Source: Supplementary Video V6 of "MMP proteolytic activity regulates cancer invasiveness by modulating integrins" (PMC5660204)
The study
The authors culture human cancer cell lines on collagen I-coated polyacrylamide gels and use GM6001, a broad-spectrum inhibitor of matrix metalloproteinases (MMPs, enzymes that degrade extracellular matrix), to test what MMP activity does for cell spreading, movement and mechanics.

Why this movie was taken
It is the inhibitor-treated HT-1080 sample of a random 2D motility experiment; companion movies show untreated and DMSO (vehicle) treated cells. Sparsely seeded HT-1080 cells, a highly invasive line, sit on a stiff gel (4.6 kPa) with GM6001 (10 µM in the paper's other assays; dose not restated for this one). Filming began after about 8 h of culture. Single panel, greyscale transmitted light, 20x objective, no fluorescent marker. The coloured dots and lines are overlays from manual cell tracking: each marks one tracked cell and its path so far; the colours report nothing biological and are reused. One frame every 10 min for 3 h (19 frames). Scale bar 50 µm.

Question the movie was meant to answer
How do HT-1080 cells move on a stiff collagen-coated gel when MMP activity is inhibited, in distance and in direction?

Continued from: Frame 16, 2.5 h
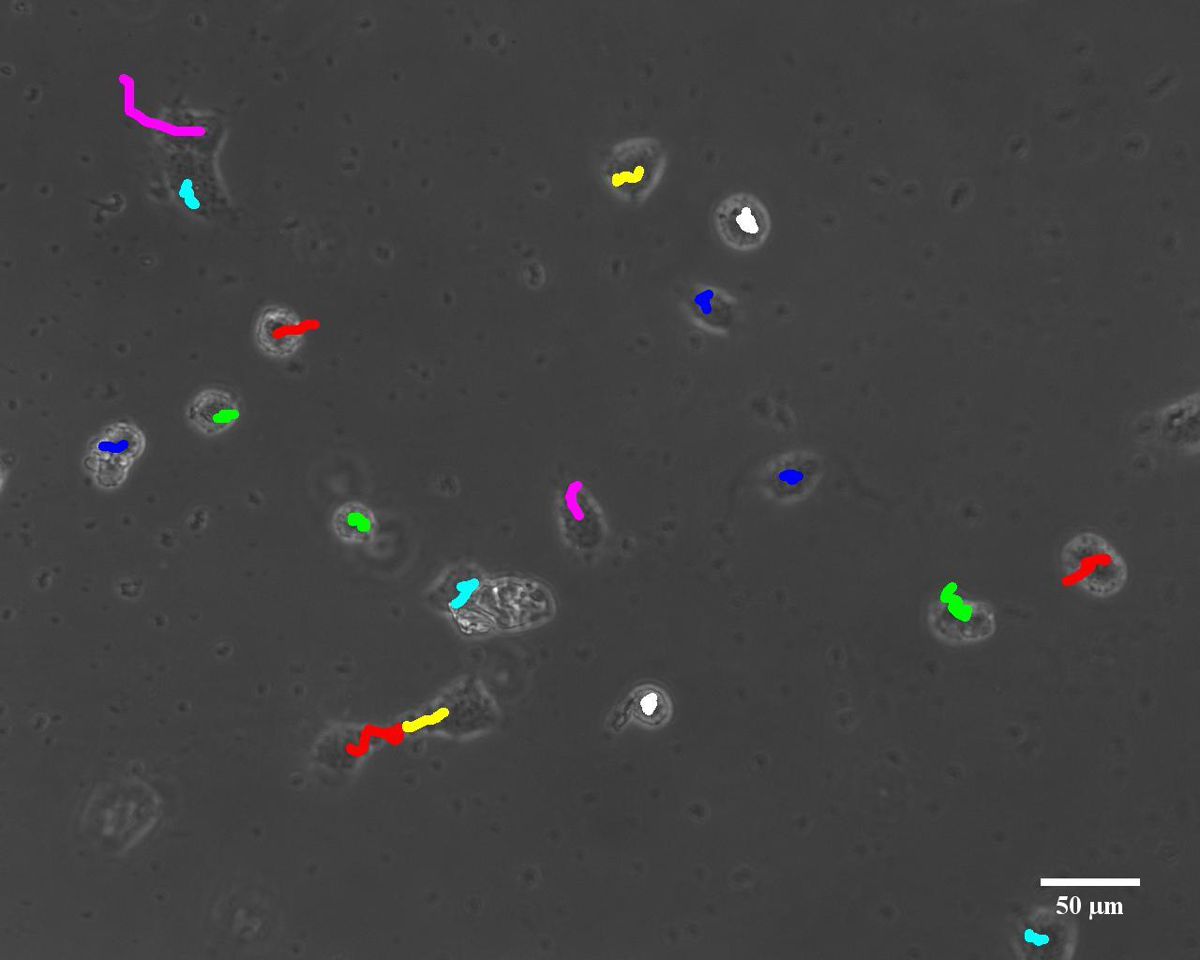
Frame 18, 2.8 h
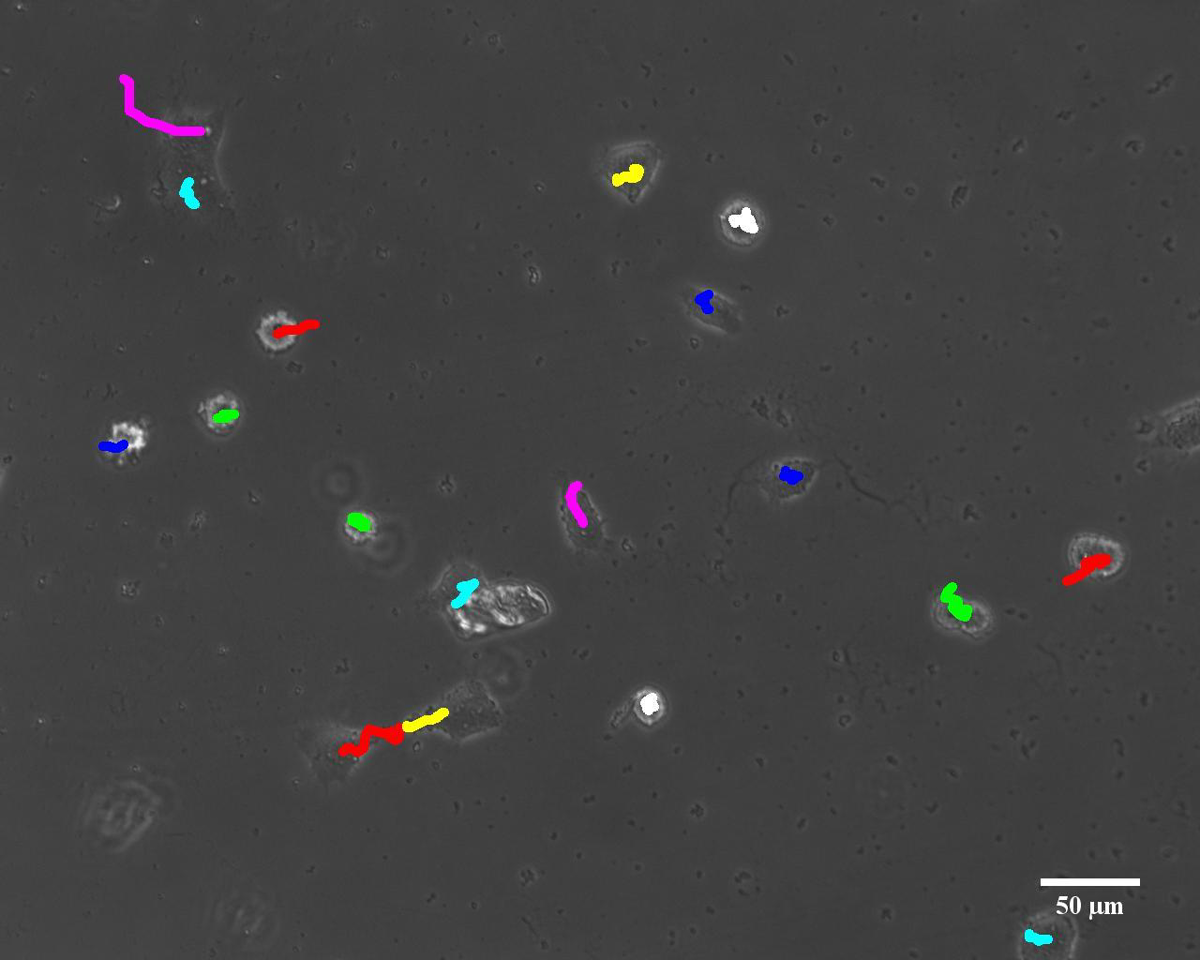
The rounded cells are still recycling their surfaces without gaining a front. The far-left cell draws its bleb cluster back into a single body by 2.7 h, with its centre within about 4 µm of where it was before they formed, confirming that those blebs were reversible. The small cell beside it rounds and slips about 8 µm, then partly returns, as expected if it is weakly anchored. The two-bodied object near the right edge is again plainly two-lobed at 2.7 h and keeps a notch at 2.8 h, neither merging nor parting, which suits two adhering cells as well as one contracting cell.

At 2.8 h all the rounded cells turn jagged at once while fine texture on the gel sharpens, so this is a focus shift rather than synchronous blebbing or death.

Net travel is small even among anchored cells. In the stretched pair, the cell that had made the fan edges about 5 µm further outward and its margin looks broad again, while its partner's track stays put. A spread cell near the centre creeps about 4 µm along its long axis. The contacting upper-left cells hold their spread shape, so their earlier advance has stalled.

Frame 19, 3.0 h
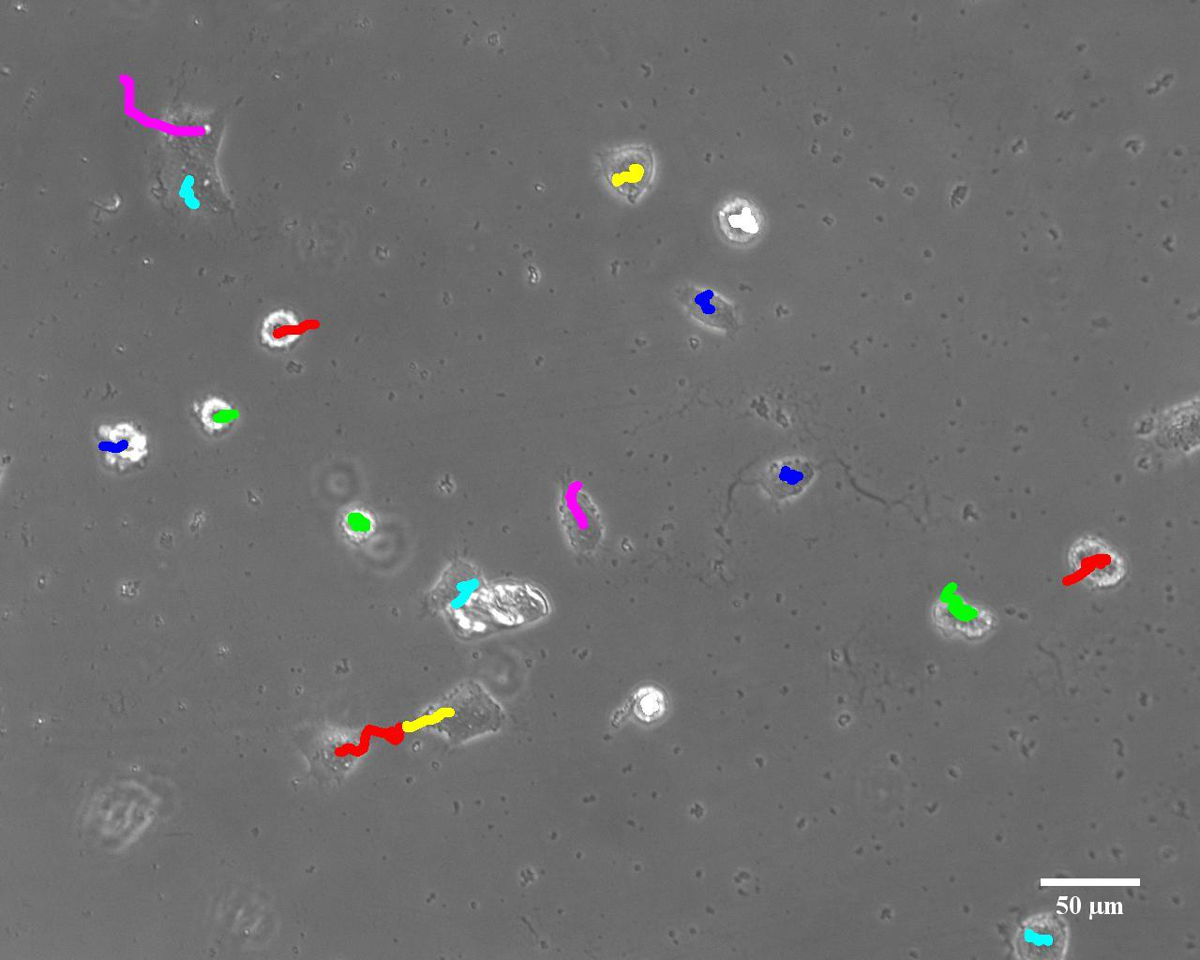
In this last interval the anchored cells make only small steps and the rounded ones remodel in place. The stretched pair's cells each advance 2–3 µm outward; whether a thread still joins them is hidden beneath the track overlays. The contacting upper-left cells hold their shape. The gel surface stays in focus and the image is much brighter, so the smoother look of several rounded cells is partly their rims bleaching out and says little about their surfaces. The far-left cell keeps coarse lobes that differ from 10 min before, so its blebbing is probably genuine.

Over 3 h, the upper-left cell travels farthest, about 47 µm net, with one early sharp turn followed by a steadier run. The pair's tracks cover about 29 and 23 µm in opposite directions. A few others reach 17–20 µm, and 11 of 18 end under 15 µm. GM6001-treated cells therefore remain motile, but sustained travel is rare and follows no common direction. Weak or immature integrin grip is a plausible limit, though tracking lag adds error, and attributing slow movement to MMP inhibition depends on comparison with the untreated and DMSO movies.

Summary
HT-1080 cells move when protrusions grip collagen, myosin pulls the body forward and the rear releases; here most cells fail to complete that cycle repeatedly. At 0 h most are compact and weakly spread, though still protrusive. By 0.5 h protrusions form and collapse: the flat cell withdraws a margin, while the joined pair flattens.

From 1.0 to 1.5 h the cells diverge. The pair stretches to about 85 µm as its members pull apart. The flat cell gives up one end and advances the other, meeting the upper-left cell at about 1.3 h, and that cell fans out on one flank. Rounded cells mostly remodel in place, probably by cortical contraction and blebbing.

By 2.0 h two upper cells begin to flatten, and they spread until about 2.3 h; the pair nears 100 µm. The edge cell near the right loses its furrow by 2.2 h without dividing; the two-bodied object beside it may be two adhering cells. Travel largely stalls by 3.0 h. A focus change at 2.8 h makes the roughening of cells from then on unreliable, but not the earlier episodes. Weak grip is probably the common limit.

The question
With GM6001, most cells move little and in no shared direction. By 3.0 h, three of 18 tracks clearly exceed 20 µm net, a few end at 17–20 µm, and 11 stay under 15 µm. The farthest is about 47 µm, roughly 16 µm/h, with an early sharp turn followed by a steadier run. The pair's members move oppositely, and many other tracks stay clustered near their start.

The companion movies set this against controls. Median net displacement over the same 3 h is about 10 µm with GM6001, 21 µm with DMSO and 29 µm untreated (16, 25 and 16 tracks measured), and most control cells are flat and widely spread from the start. Slower travel therefore accompanies both the inhibitor and poor spreading. One field per condition, a lower value in DMSO than in untreated cells, different crowding and lagging tracks limit the comparison, and the movies cannot show which MMP or substrate is responsible. Control tracks also point in many directions, so a change in persistence is not established.

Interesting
First, contact may steer movement. The upper-left cell fans sideways after touching its neighbour (1.3–1.5 h), and the pair pulls apart. This could be contact inhibition of locomotion, or sister cells separating late. The fan does not face directly away from the neighbour and spikes already stood on that side, so confidence is low. Test by comparing front direction before and after many collisions, with a Rac1 activity reporter and earlier filming to establish lineage.

Second, long, branched strands extend from a nearly stationary cell at centre right, sharp from 2.8 h and faintly present at 0 h in the same place. They could be collagen strands under tension, retraction fibres or gel creases; refocusing, rather than growth, explains their late clarity. Confidence in their identity is low. Test with labelled collagen, a membrane dye and traction beads.

Third, the refractile body hardly moves and keeps its internal folds for hours, while thin, mobile cytoplasm spreads at its tracked end from 0.5 h. In the DMSO movie a similar body stays put while a flat cell crawls around it, so a live cell attached to a dead one or to inert debris is the likelier reading. Confidence is moderate. Test with nuclear, membrane and viability dyes.

